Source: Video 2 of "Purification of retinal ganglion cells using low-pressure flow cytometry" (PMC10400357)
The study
The authors purify retinal ganglion cells (RGCs) from postnatal day 2 Sprague Dawley rats, either by immunopanning on Thy-1 antibody or by low-pressure fluorescence cell sorting of Thy-1-labelled cells, and compare the two preparations in culture.

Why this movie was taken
It is one of four calcium recordings covering the two isolation methods and two stimuli, 100 mM potassium chloride or 50 µM glutamate. The files are not labelled individually, so which method and stimulus this one shows is unsure. RGCs were grown for 7 days on poly-D-lysine/laminin glass-bottom dishes and loaded with the dye FLIPR Calcium 5 (brighter when intracellular calcium rises). Single field, widefield fluorescence, 10x objective, GFP filter set; the colour scale is not explained. The stimulus was added by hand with a pipette after a baseline, given as 60 s in the caption and 100 s in the methods; the methods give a further 200 s of recording. Frame interval and scale are not stated.

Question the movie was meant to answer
Does the calcium signal of the cultured RGCs change during the recording, and if so when and in which parts of the field?

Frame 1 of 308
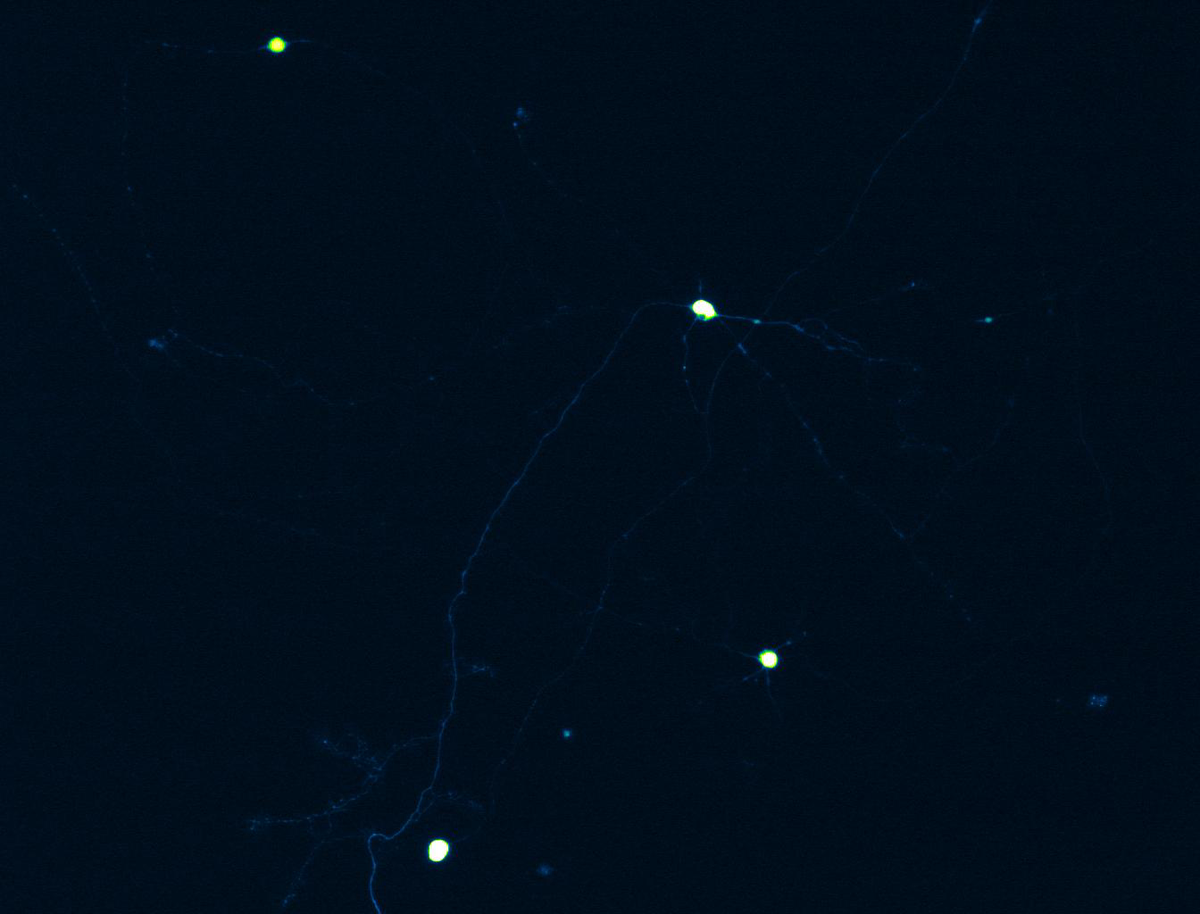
These are retinal ganglion cells from newborn rats, grown for a week apart from their normal retinal partners, and at this first frame they are presumably at rest before the stimulus. Ganglion cells normally collect glutamate input from bipolar cells on their dendrites and send spikes down an axon to the brain. Here the central neuron has regrown a branched arbor and one very long, probably axonal, process. The neuron below it carries short processes radiating from its soma, with longer ones barely visible beyond them. A dimmer neuron has thin processes leaving opposite sides of its body, and a fourth bright, round cell shows no neurite that clearly belongs to it.

Pumps and exchangers hold resting calcium near 100 nM in neurons generally. The stimulus will test whether these cells can admit calcium: high potassium would depolarise them and open voltage-gated channels, whereas glutamate would act first through AMPA/kainate and NMDA receptors.

Calcium 5 signal is strong in the somata and faint in the neurites, which probably reflects the greater dye-filled thickness of the cell body rather than ongoing activity; one frame cannot separate the two. Three somata already sit at or near the top of the display, so a rise may show more clearly in the dimmer soma, the neurites and the soma margins.

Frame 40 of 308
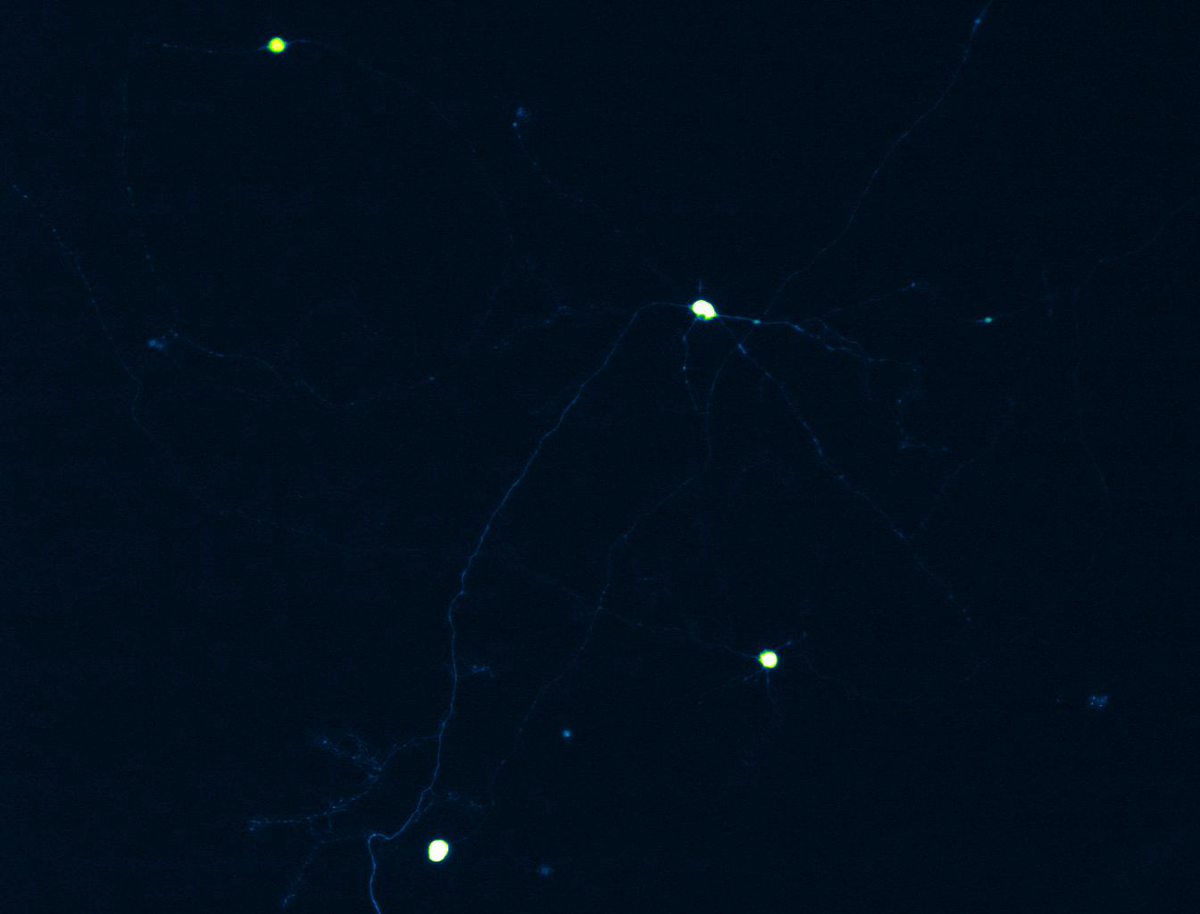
The central neuron has fired a brief calcium transient on its own and is back at baseline by frame 40, while its neighbours stayed quiet. Calcium 5 signal in its proximal arbor starts to climb at about frame 6, peaks around frames 11 to 13 roughly two thirds above its later baseline, and fades over the next 15 frames or so. The soma margin rises by about 8% with it and the long process by several percent, so the event involves the whole cell. The dimmer, bipolar-shaped soma, which has room to brighten, holds within 2%.

A rise of several frames with a slower decay fits a burst of spikes or a depolarisation that opens voltage-gated channels, followed by extrusion. No stimulus is due this early and no other neuron joins, so the event is probably spontaneous. In the intact newborn retina, starburst amacrine cells drive ganglion cells in waves (PMC9938278); purification should remove that drive, so intrinsic excitability or a sparse synaptic input is more likely here. Single spikes in the other cells could still escape detection.

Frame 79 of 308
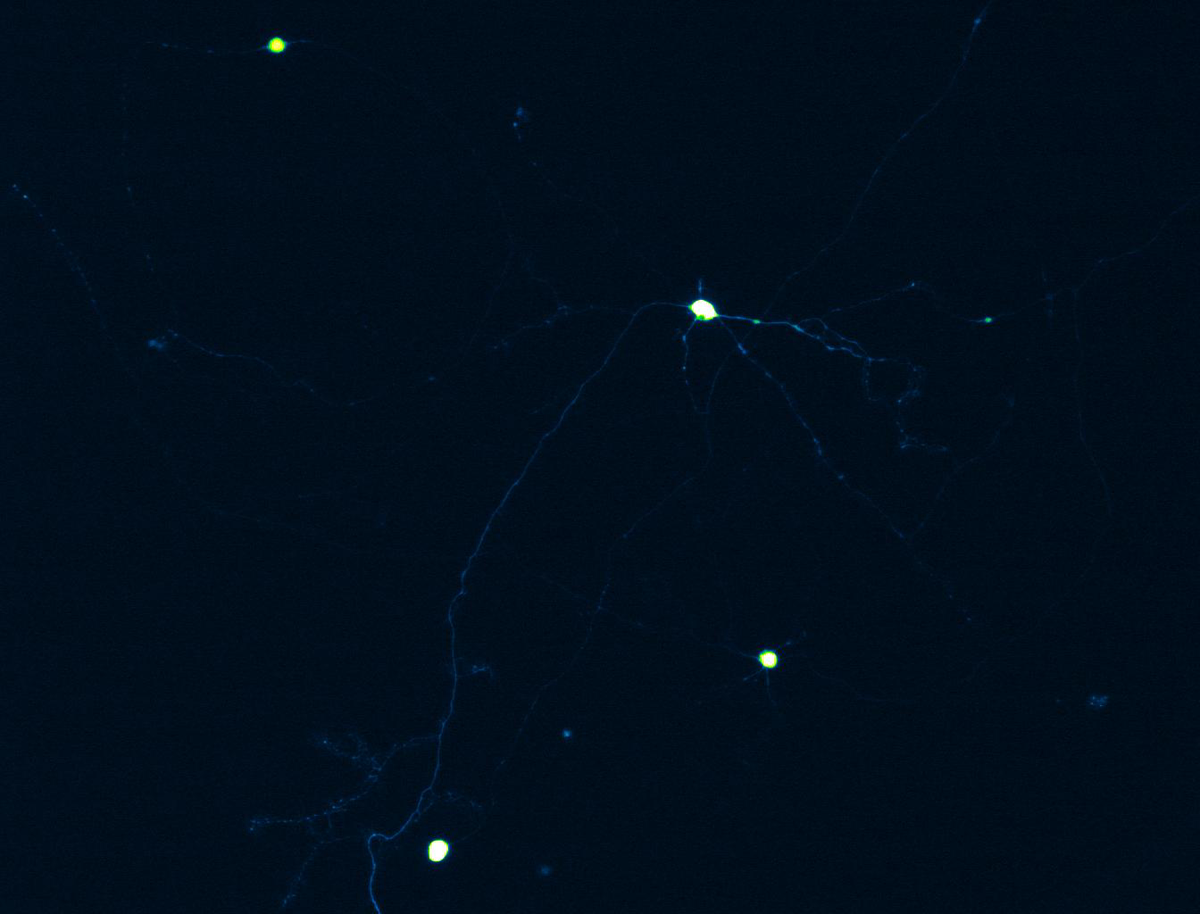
The central neuron raises its calcium again, this time more strongly and for longer, while its neighbours stay at baseline. Calcium 5 signal starts up at frame 42 and peaks near frames 47 to 48, at about 2.5 times baseline in the proximal arbor and nearly double in its distal branches. The soma margin gains about a quarter. The long, probably axonal process also gains, by about 20% near the soma and 8% farther out, so the event spreads through the whole cell. By frame 79 the signal has slipped only slightly from its peak.

A rise confined to one cell argues against bath-applied potassium, which should depolarise every healthy neuron, and the bipolar-shaped soma does not change. The earlier transient in the same cell makes a second spontaneous depolarisation the best reading, with repeated spiking or continued channel opening balancing extrusion to hold the plateau. The smaller gain in the long process may reflect fewer calcium channels or brighter resting dye.

A focus change is unlikely, because most other thin neurites do not sharpen with it. A few beads at a distant neurite tip brighten in the same few frames, perhaps by coincidence. No other soma is recruited.

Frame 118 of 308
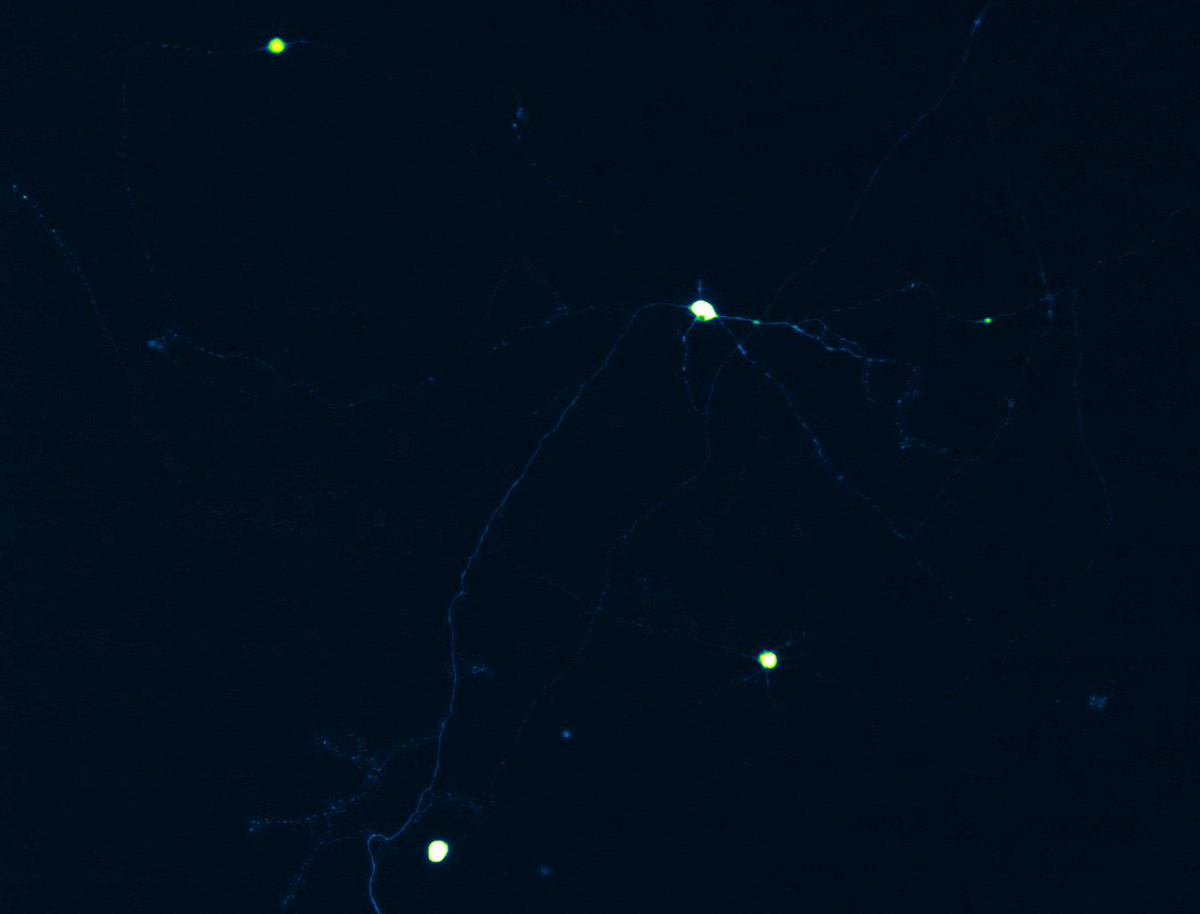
The central neuron keeps most of its raised calcium, slipping slowly by about 10% in the arbor and 5% in the soma, while a few other neurites load calcium gradually. On the far side of its arbor, two thin crossing neurites, one with a compact swelling, climb two- to threefold between about frames 79 and 97 and then stay up. The lower neuron's long curved process gains slightly, as do beads at a distant tip. The bipolar-shaped soma stays level apart from slow dimming of a few percent, probably bleaching.

Other thin neurites, including one crossing near the central soma, do not change, so focus cannot explain this selective rise. It probably reports sustained activity or extra calcium leak in axons or dendrites whose somata cannot be identified. The slow run-down in the central neuron fits extrusion gradually overtaking entry, with some bleaching.

The stimulus may just be arriving. The field begins to shift slightly at frame 117, and in the study's three other recordings a similar shift comes a few frames before the calcium rise, as expected from pipetting into the dish. Two of those recordings run 300 and 301 frames, so about one frame per second is likely, which puts this moment close to the methods' 100 s baseline with some delay.

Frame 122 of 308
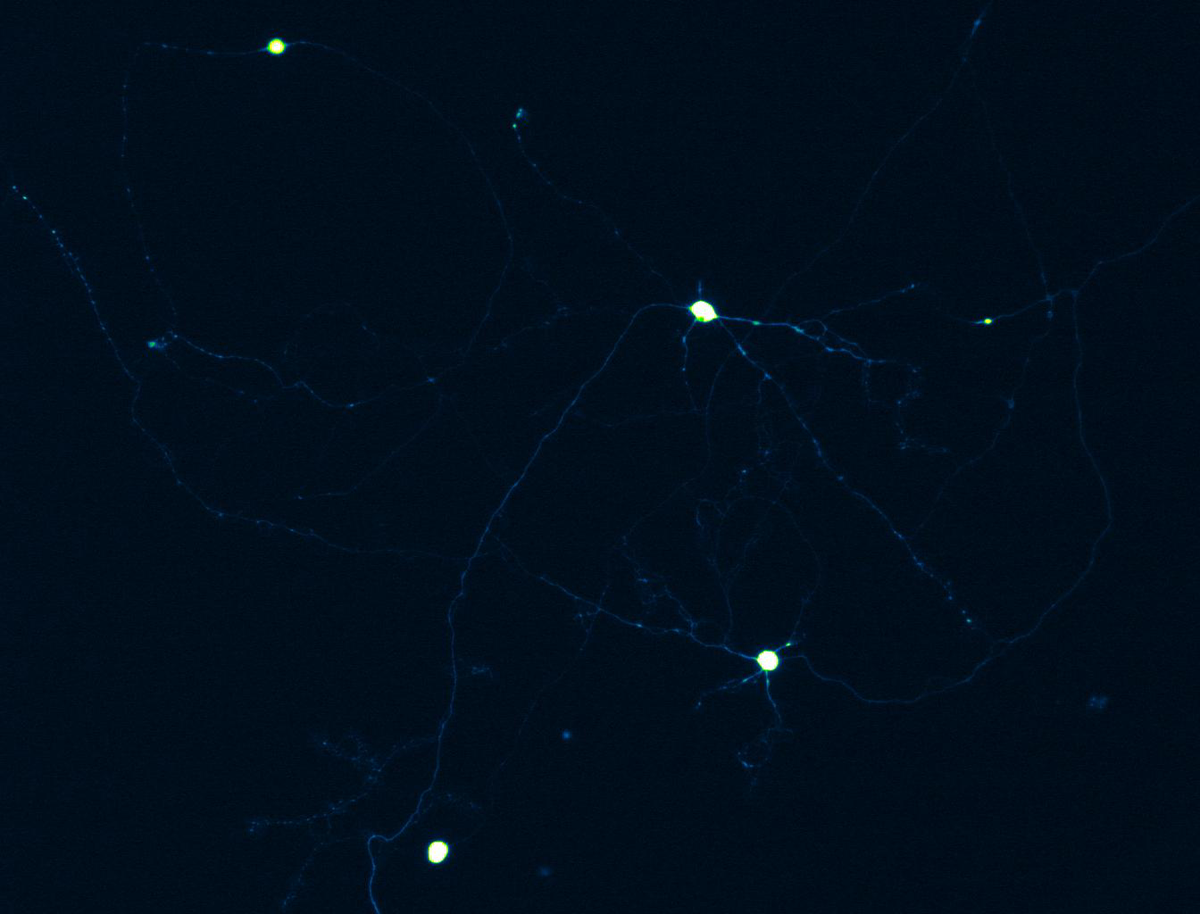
The neurons are now admitting calcium in earnest: this is the first clear multi-cell response, and the stimulus has very probably reached them. The lower neuron leads, a short process and its soma brightening slightly at frame 120, then its soma and much of its arbor rising strongly through 121 and 122. The bipolar-shaped soma starts one frame later and more modestly as its two long processes emerge, along with beaded neurites across the field. Cell-free spots and the far part of the central neuron's long process dim by about a fifth over the same frames, so brighter illumination cannot explain the rise.

Near-simultaneous signal in soma and branches suggests entry through channels along the membrane, faster than calcium could diffuse from the soma. Potassium would open voltage-gated channels directly; glutamate would add receptor-mediated entry. Staggered onset probably reflects uneven mixing or differing excitability, and cannot distinguish them.

The central neuron, already raised, adds little: its soma margin and proximal arbor gain less than a tenth, while its distal branches dim. Beaded neurites running up and down from it brighten two- to threefold, but they had not shared its earlier spontaneous events, except close to the soma, so they may belong to other cells. The round cell shows no clear response.

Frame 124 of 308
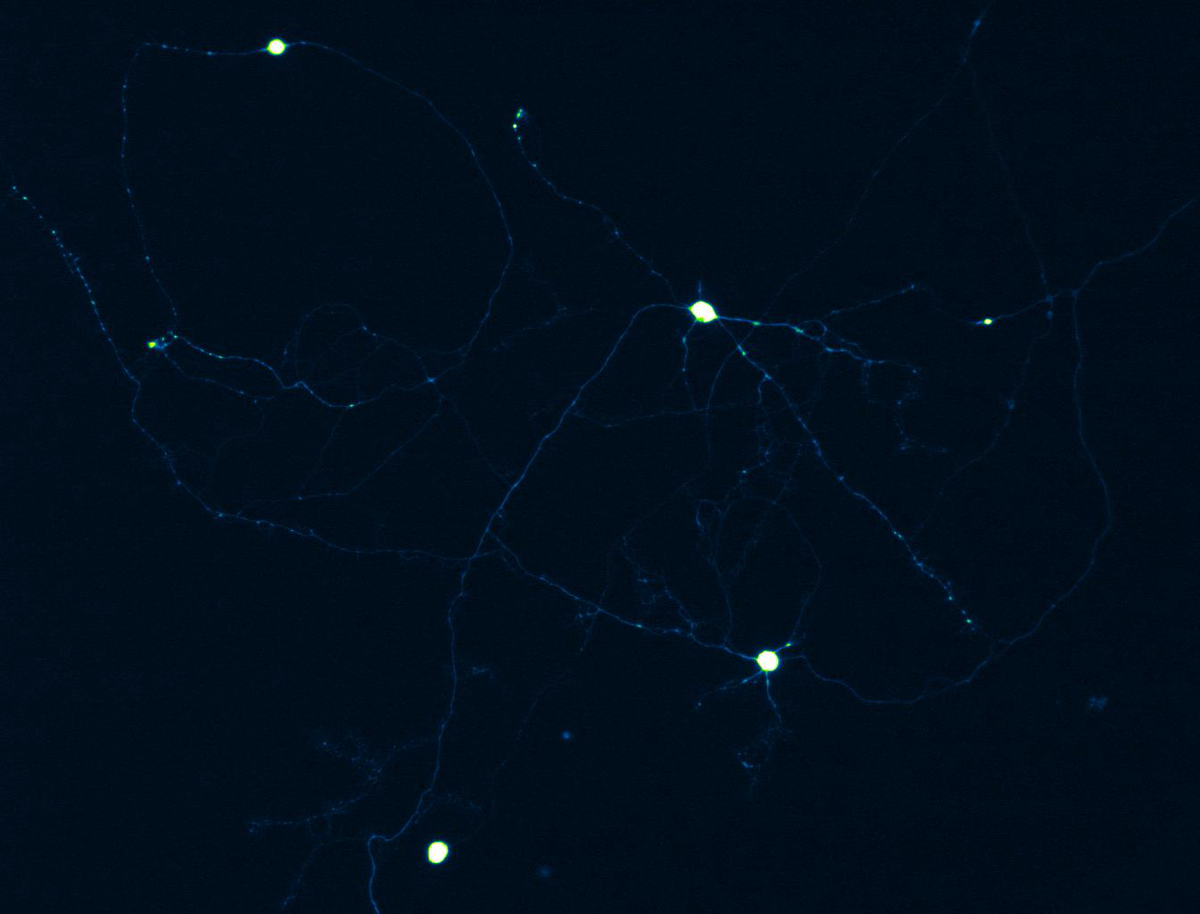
The calcium rise is now strengthening in neurites on the bipolar-shaped neuron's side of the field, while the lower neuron, which led, holds a plateau. The bipolar-shaped soma is still climbing at frame 124, about 60% above its resting signal. Both its processes strengthen along their length, to three or four times rest, with no visible front leaving the soma, which again favours entry all along the membrane.

Beaded neurites beyond it gain signal together, and fine side branches emerge. Two compact swellings become conspicuous, one at the end of the thin beaded neurite above the central neuron. They rise about four-fold, no more in proportion than the thin neurites beside them, so their prominence probably comes from greater dye-filled thickness; growth cones or large varicosities remain possible identities.

The near half of the central neuron's long process brightens by about half while the far half keeps dimming. Since the lower neuron's process reaches it where the brightening begins, a responding neurite may run alongside. The order of onsets fits hand-added stimulus mixing across the dish, but differing excitability or synaptic recruitment remains possible. Potassium and glutamate are still indistinguishable.

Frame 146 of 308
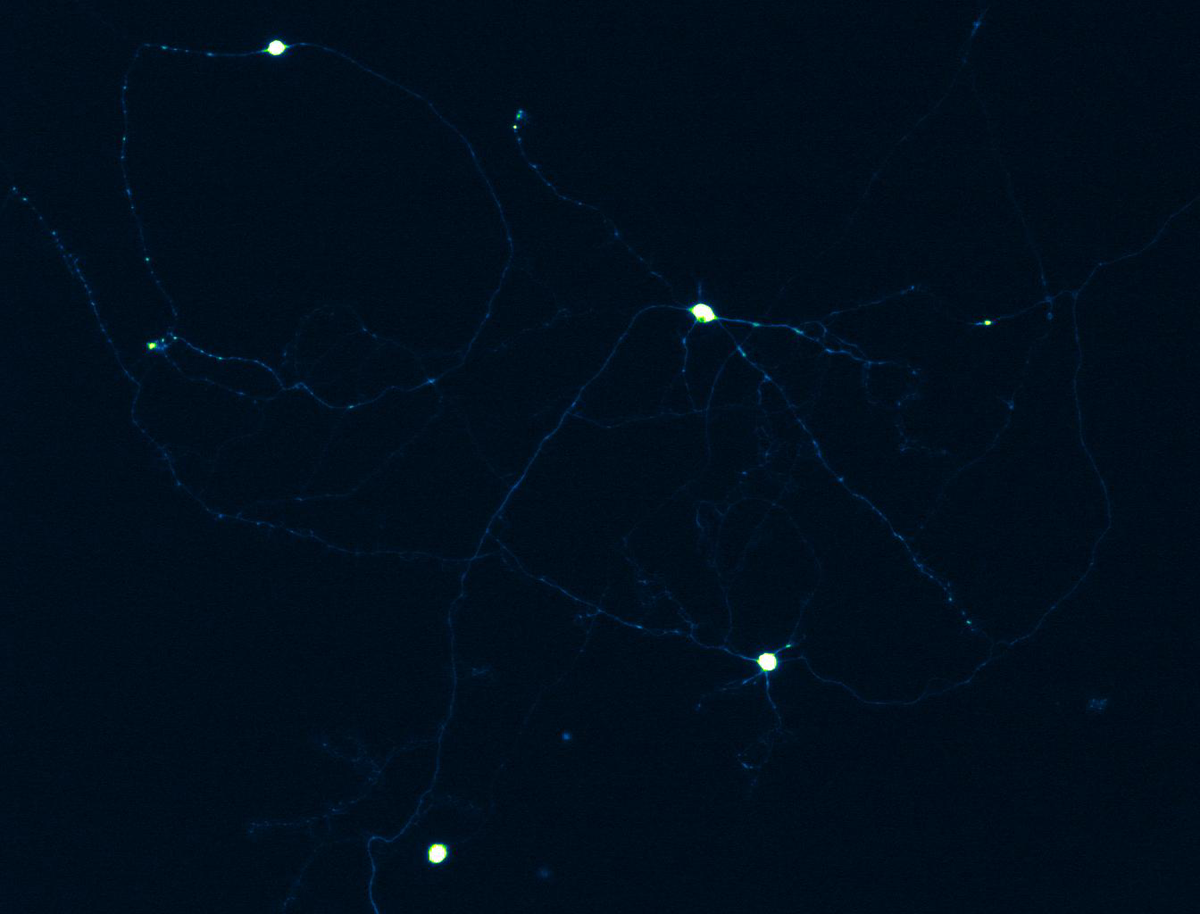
The responding neurons have passed their calcium peak and are now partly running down. The lower neuron peaks near frames 122 to 124, the bipolar-shaped neuron and its processes near 127 to 129. By frame 146 the bipolar-shaped soma keeps about 80% of its rise, while its two long processes and the lower neuron's branches keep roughly 60 to 75%. The lower neuron's curved process loses almost nothing.

No responding cell returns to its pre-stimulus level, suggesting that the stimulus is still in the dish and entry partly balances removal. Thin branches have more membrane per volume, so pumps and exchangers could lower their calcium sooner as voltage-gated channels inactivate or glutamate receptors desensitise. Some of the loss is optical: the unresponsive round cell and the far half of the long process also dim by about a fifth after frame 124, as thin lines broaden slightly. The bipolar-shaped neuron's processes lose more than that, so part of the decline is probably real.

The central neuron's soma margin falls back to about its frame 40 level, but the same dimming prevents a clear reading. No repeated transients or new wave appear, so the neurons give no evidence of synaptic recruitment. A sustained response fits potassium well, but lingering glutamate could do the same.

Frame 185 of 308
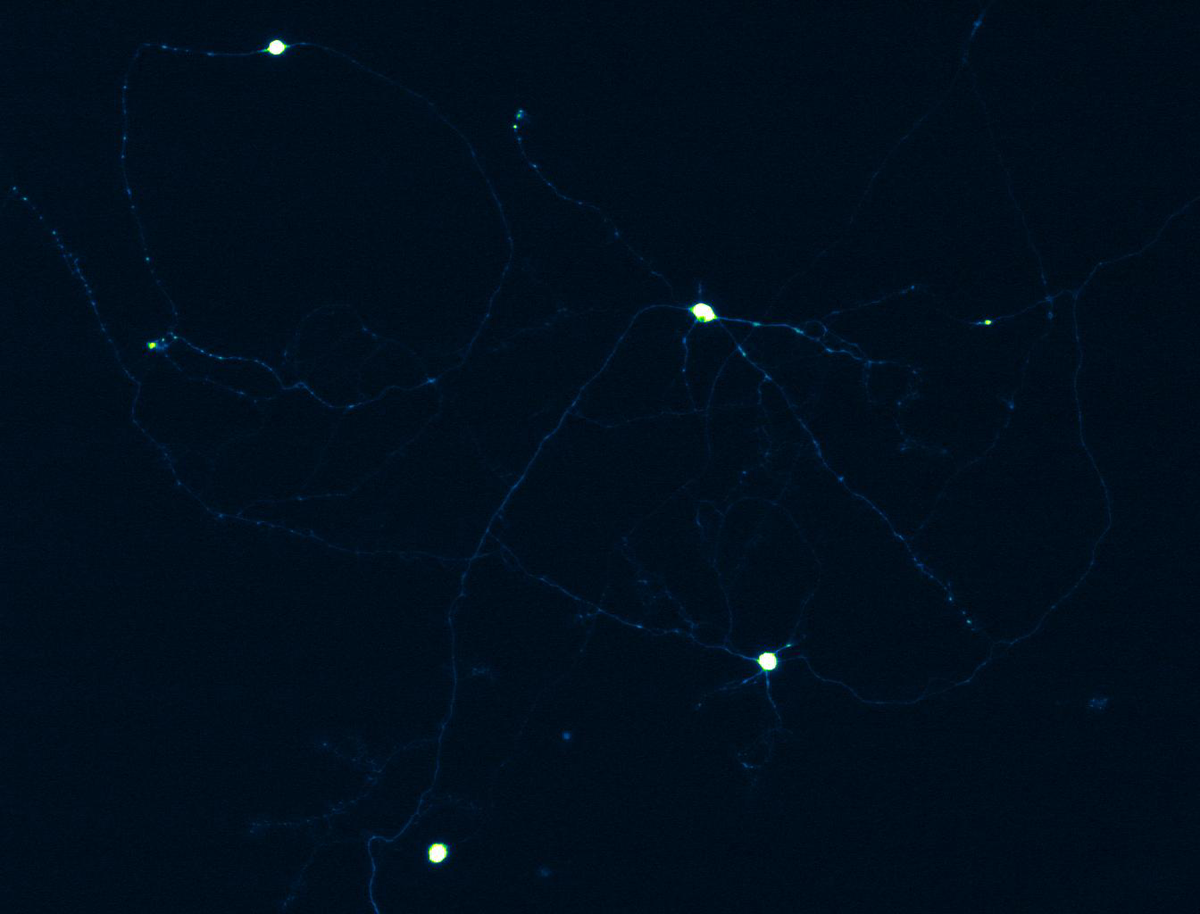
The responding neurons continue to lower their calcium without reaching baseline. The bipolar-shaped neuron's long curved process loses about another quarter of its Calcium 5 signal and keeps roughly 40% of its peak rise. Its other process keeps nearly half, the lower neuron's left process about 60%, and the lower neuron's curved process still about 90%. The bipolar-shaped soma keeps about three quarters and stays near the top of the display.

The rise took only a few frames, but this decline stretches over about 60. Entry therefore probably continues at a reduced rate, with partial channel inactivation or receptor desensitisation letting pumps and exchangers gain. Mitochondria that took up calcium during the peak could also prolong the tail by releasing it. The unresponsive round cell and the far half of the central neuron's long process barely change over this interval, so focus and bleaching cannot explain most of the fall. The differences between processes suggest that the balance of entry and extrusion varies locally, even within one neuron.

No repeated transients or new waves appear. The neurites keep their courses without visible retraction or fresh swelling, so this calcium load has caused no obvious structural damage so far.

